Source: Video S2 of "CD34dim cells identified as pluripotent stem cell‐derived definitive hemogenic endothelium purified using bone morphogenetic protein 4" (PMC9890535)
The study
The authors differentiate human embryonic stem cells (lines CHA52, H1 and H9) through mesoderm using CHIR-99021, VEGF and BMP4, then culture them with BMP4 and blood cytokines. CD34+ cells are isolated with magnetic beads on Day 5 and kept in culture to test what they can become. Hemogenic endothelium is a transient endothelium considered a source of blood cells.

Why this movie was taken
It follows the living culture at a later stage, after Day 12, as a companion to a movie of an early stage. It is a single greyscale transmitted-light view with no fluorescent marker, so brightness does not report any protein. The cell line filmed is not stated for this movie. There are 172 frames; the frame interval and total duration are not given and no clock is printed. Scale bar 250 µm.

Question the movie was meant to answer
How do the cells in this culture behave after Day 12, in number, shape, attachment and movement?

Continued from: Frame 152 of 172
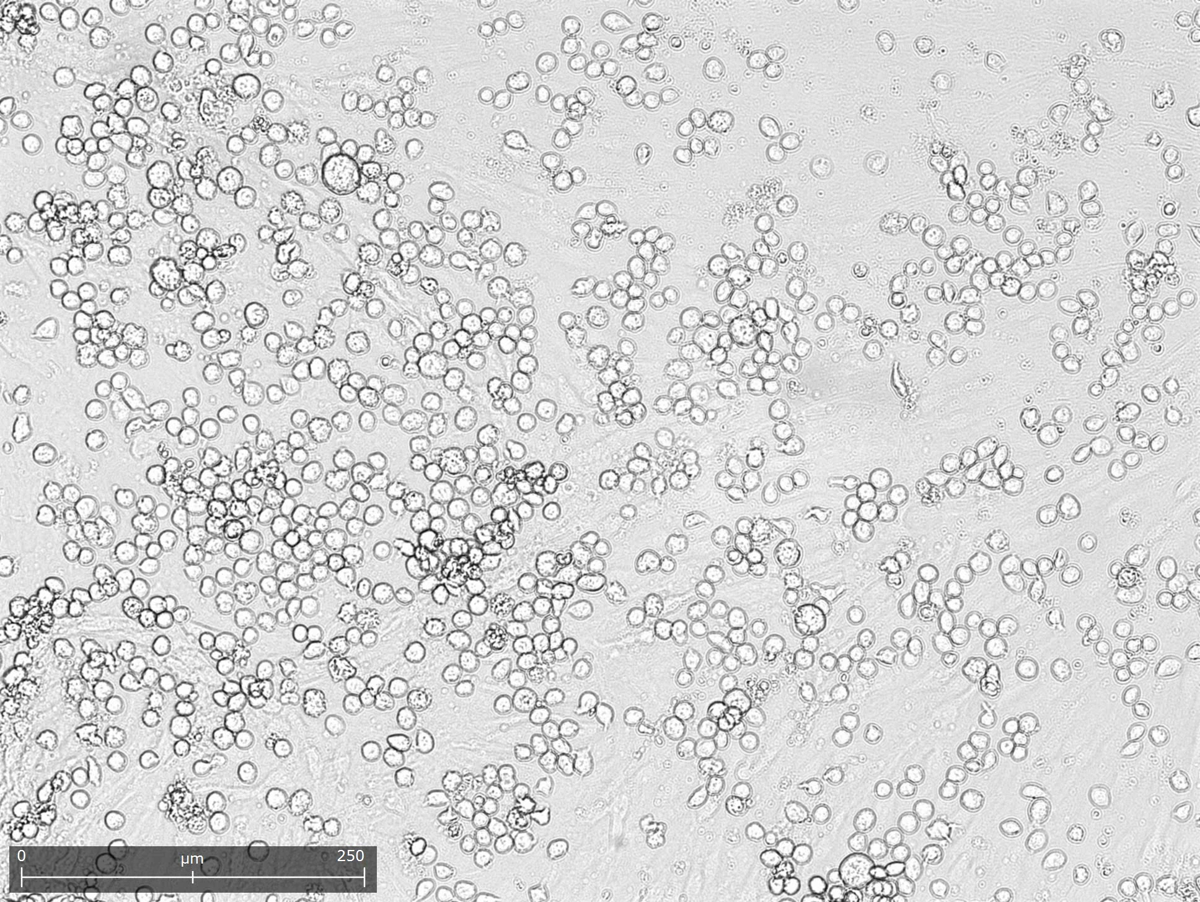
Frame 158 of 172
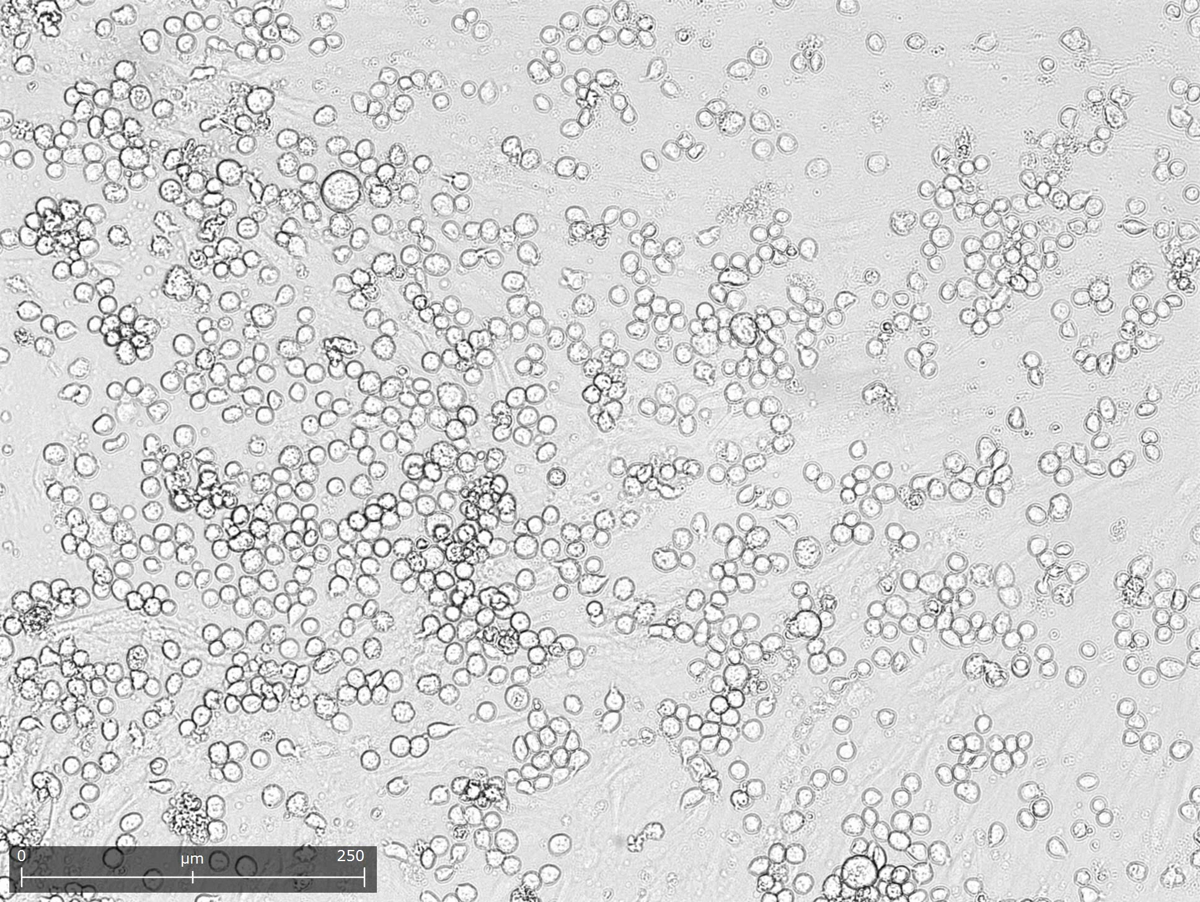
The round cells loosen their longest-lasting stack without fully dispersing it. The central cells first spread into a downward column, briefly repack into a dense block around the middle of the interval, then end as a looser strand running down from the granular knot. Weak adhesion, perhaps helped by sticky debris, probably lets neighbours slide while staying connected. To the left, the mound's granular material draws into a smaller, dark aggregate as many surrounding cells lie in a single layer. A compact rosette forms farther up, and cells at upper right pack together, so gathering and release remain local.

The enlarged granular cell in the upper-left crowd ends separate from the clump once beside it, with no visible uptake; this weakens the debris-handling reading. Right of centre, the thin spindle is replaced by a compact angular cell, probably the same cell retracting. The largest smooth cells stay whole, and the aligned layer stays anchored. Division goes on among ordinary cells: one right of centre and one near the top each split into a small pair around frame 154, though the total does not change clearly over this short interval.

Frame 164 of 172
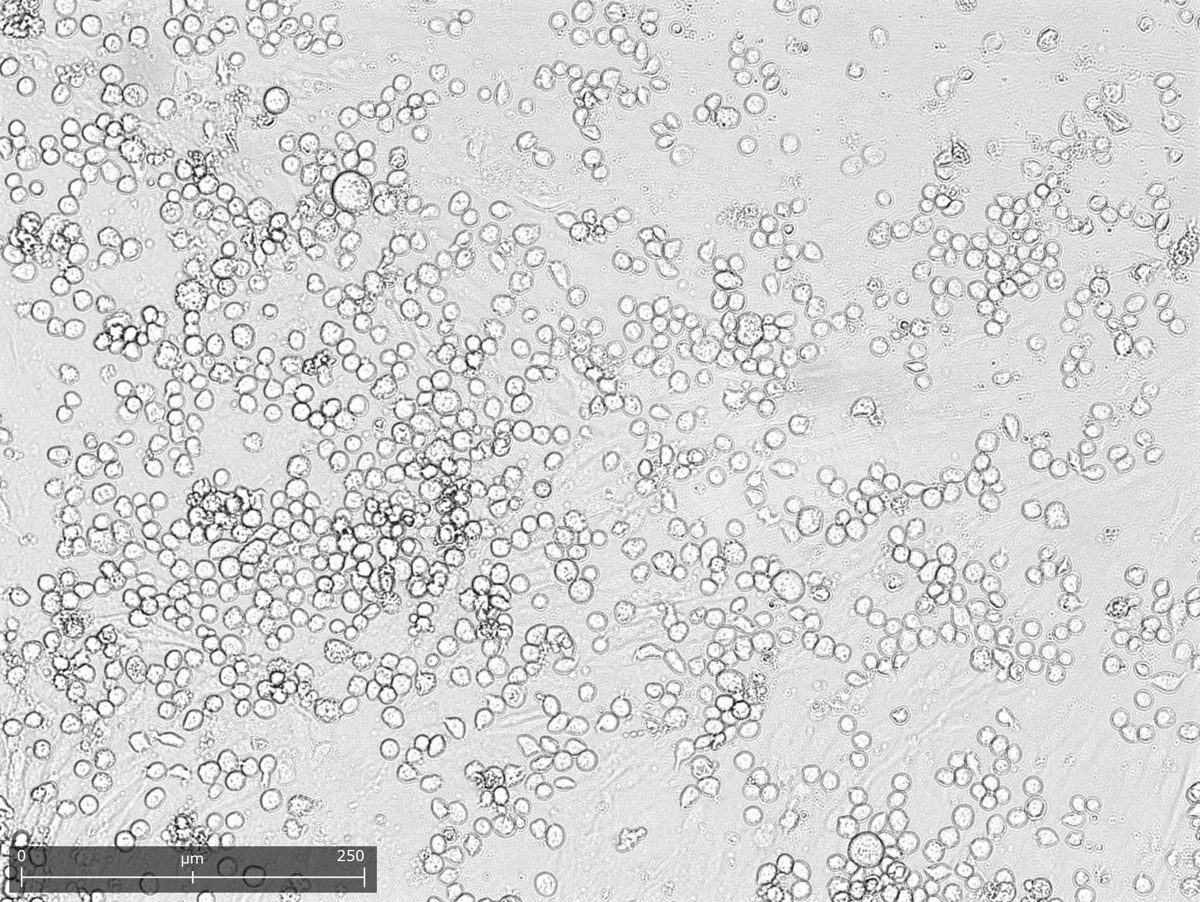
The round cells left of centre draw together again, so the loosening of the central strand was another temporary phase. Its cells and those around the left granular aggregate first thicken into a continuous crowd. Late in the interval, a tight, stacked pile forms between them, then broadens into a dense band as the area above it nearly empties. Crowding and clearing side by side point mainly to redistribution, probably through weak adhesion with tugging or local drift. Growth continues underneath: a cell within this region divides around frame 162, and round outlines rise by several per cent.

The granular aggregate stays compact within this crowd, supporting retention by sticky debris, but the rosette farther up holds until late and then partly opens. At the left edge, the granular clump shifts inward and loses much of its dense ring, so debris does not hold cells permanently. The enlarged granular cell meets a dark clump midway, but no uptake is visible.

A large cell at the lower edge shows internal partitions at frames 159–160 and is a smooth, single cell again by about frame 162, which probably reflects another failed division. The large smooth cell right of centre drifts more than one diameter without dividing. The aligned layer stays anchored.

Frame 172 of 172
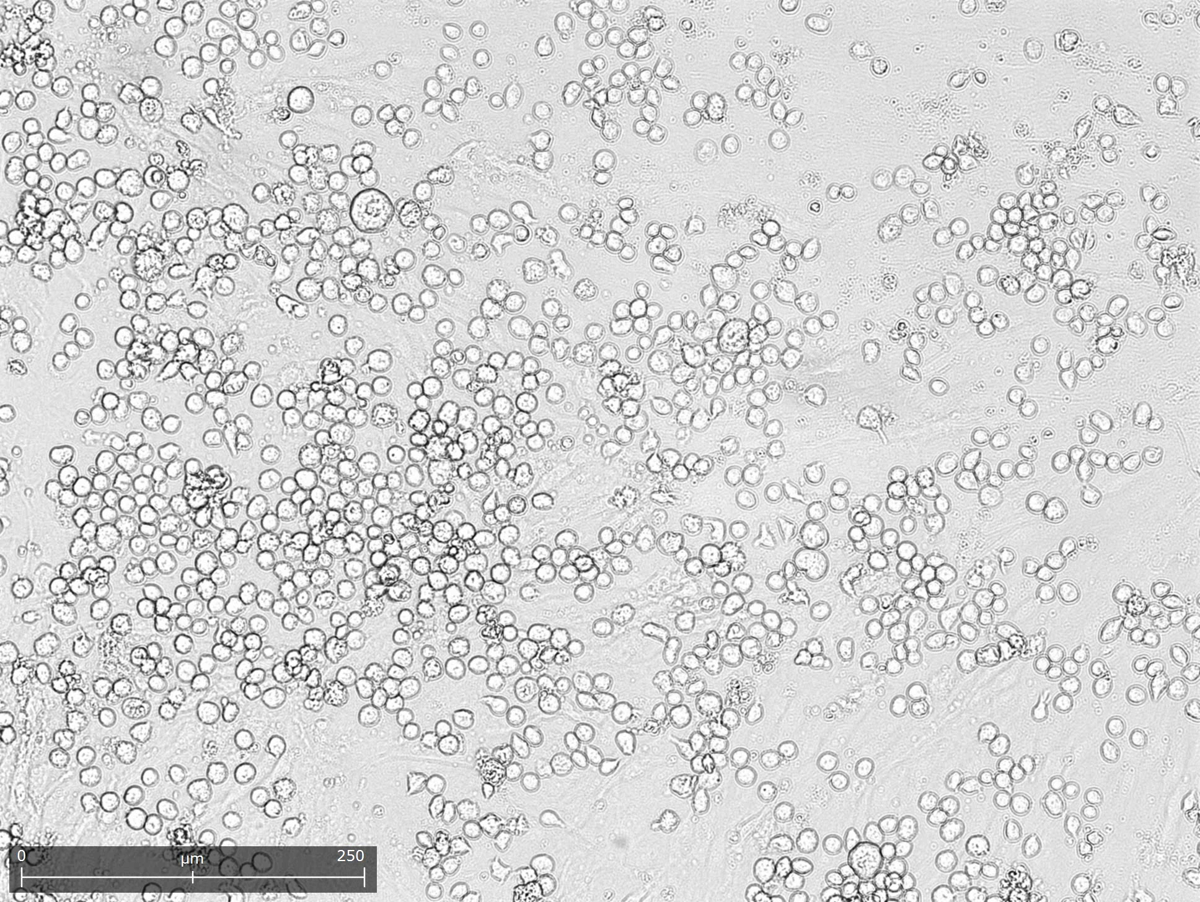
The round cells left of centre relax again, ending the movie in motion with no settled arrangement. Their dense band spreads into a broad, mostly single-layered sheet that partly refills the bare area above, while a stacked knot tightens at its upper right. The granular aggregate stays compact among them, but farther up, the group near the enlarged granular cell briefly joins it in a column, then loosens. Weak, reversible adhesion still fits best, with crawling, tugging and fluid drift unresolved.

Right of centre, two large cells that began about two diameters apart drift together and end touching. They are the two products of the multipolar division seen around frames 125–129, so both have survived it, and the granular one has become smoother. In the open area above them, a compact cell extends a thin process, and angular cells appear beside the pair, so some cells still grip and remodel.

Ordinary cells are still dividing at the end: at the right, one shows a dividing band at frame 166, a furrow at frames 167–168 and two daughters by about frame 170. The aligned layer remains anchored. The culture keeps many smooth, intact round cells alongside debris; macrophage-like clearance and blood identity remain unproven without markers.

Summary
A spread, aligned adherent layer supports loosely attached, round, blood-like cells that multiply throughout the movie. Hundreds are present in frame 1, so much release from endothelium probably came earlier; a patch of pale flat cells above the centre gives way to rounder ones by about frame 24, which may be late rounding up. Once focus settles, round outlines rise about 2.5-fold from frame 5 to frame 172, and individual cells can be seen cleaving into smaller touching pairs (for example frames 6–7, 33, 75, 84–85, 101, 116, 133, 154 and 170). Division is therefore a direct source of the increase; further release or arrival may add to it.

Meanwhile the round cells alternately stack and spread, probably through weak, reversible adhesion plus crawling, tugging or fluid drift. Granular material often holds clusters, but never permanently. Some cells become angular, tapered or fan-shaped and retract again (frames 139–146). A few giant cells enter mitosis without dividing cleanly: the upper-left one lobes and rejoins twice (frames 40–45 and 125–127), and the one right of centre splits into about four lobes, three bodies and finally two cells (frames 125–129). Real times are unknown.

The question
The movie answers most of it. Number: round cells increase about 2.5-fold, steadily, with resolved divisions in most intervals; the contribution of release and death is not measured. Shape: most stay round, smooth and about 15 µm across, while a minority become spindle-shaped, angular or spread, and a few are giant. Attachment: round cells bind weakly to each other, to debris and perhaps to the layer below, which keeps its place and alignment. Movement: they shift, cluster and disperse throughout, although active and passive motion cannot be separated. Blood identity, origin and hourly rates need markers, lineage tracking and frame times.

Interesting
1. Giant cells, about 30 µm across in the upper-left case, repeatedly start and abort division. That cell travels roughly 250 µm and its two attempts lie about 85 frames apart; a large cell at the lower edge probably does the same around frames 159–162. Early megakaryocytes become polyploid by forming a furrow that regresses (PMC3021501), and another movie from this study follows megakaryoblasts. Megakaryocyte-like endomitosis fits well, but other polyploid or faulty mitosis is possible. Confidence: high for failed cleavage in the upper-left cell, moderate for endomitosis, low to moderate for lineage. Test with DNA content, a chromatin reporter and CD41/CD42.

2. Round cells repeatedly collect around granular debris, and angular cells accompanied a moving dark body (frames 46–99). Debris could be a passive glue, or macrophage-like cells could be carrying and clearing it. Confidence: high for association, low for clearance. Test with a pH-sensitive debris dye, CD14/CD68, and annexin V or DNase.

3. Round cells more than double in every quarter of the field, but rise somewhat more on the left (nearly threefold) than on the right (about twofold), and the upper right stays sparsest. Local differences in division, a supportive adherent niche, or drift into a low spot could explain this. Confidence: moderate for the pattern, low for the cause. Test with EdU, lineage-labelled tracking, beads as passive controls, and a rotated dish.

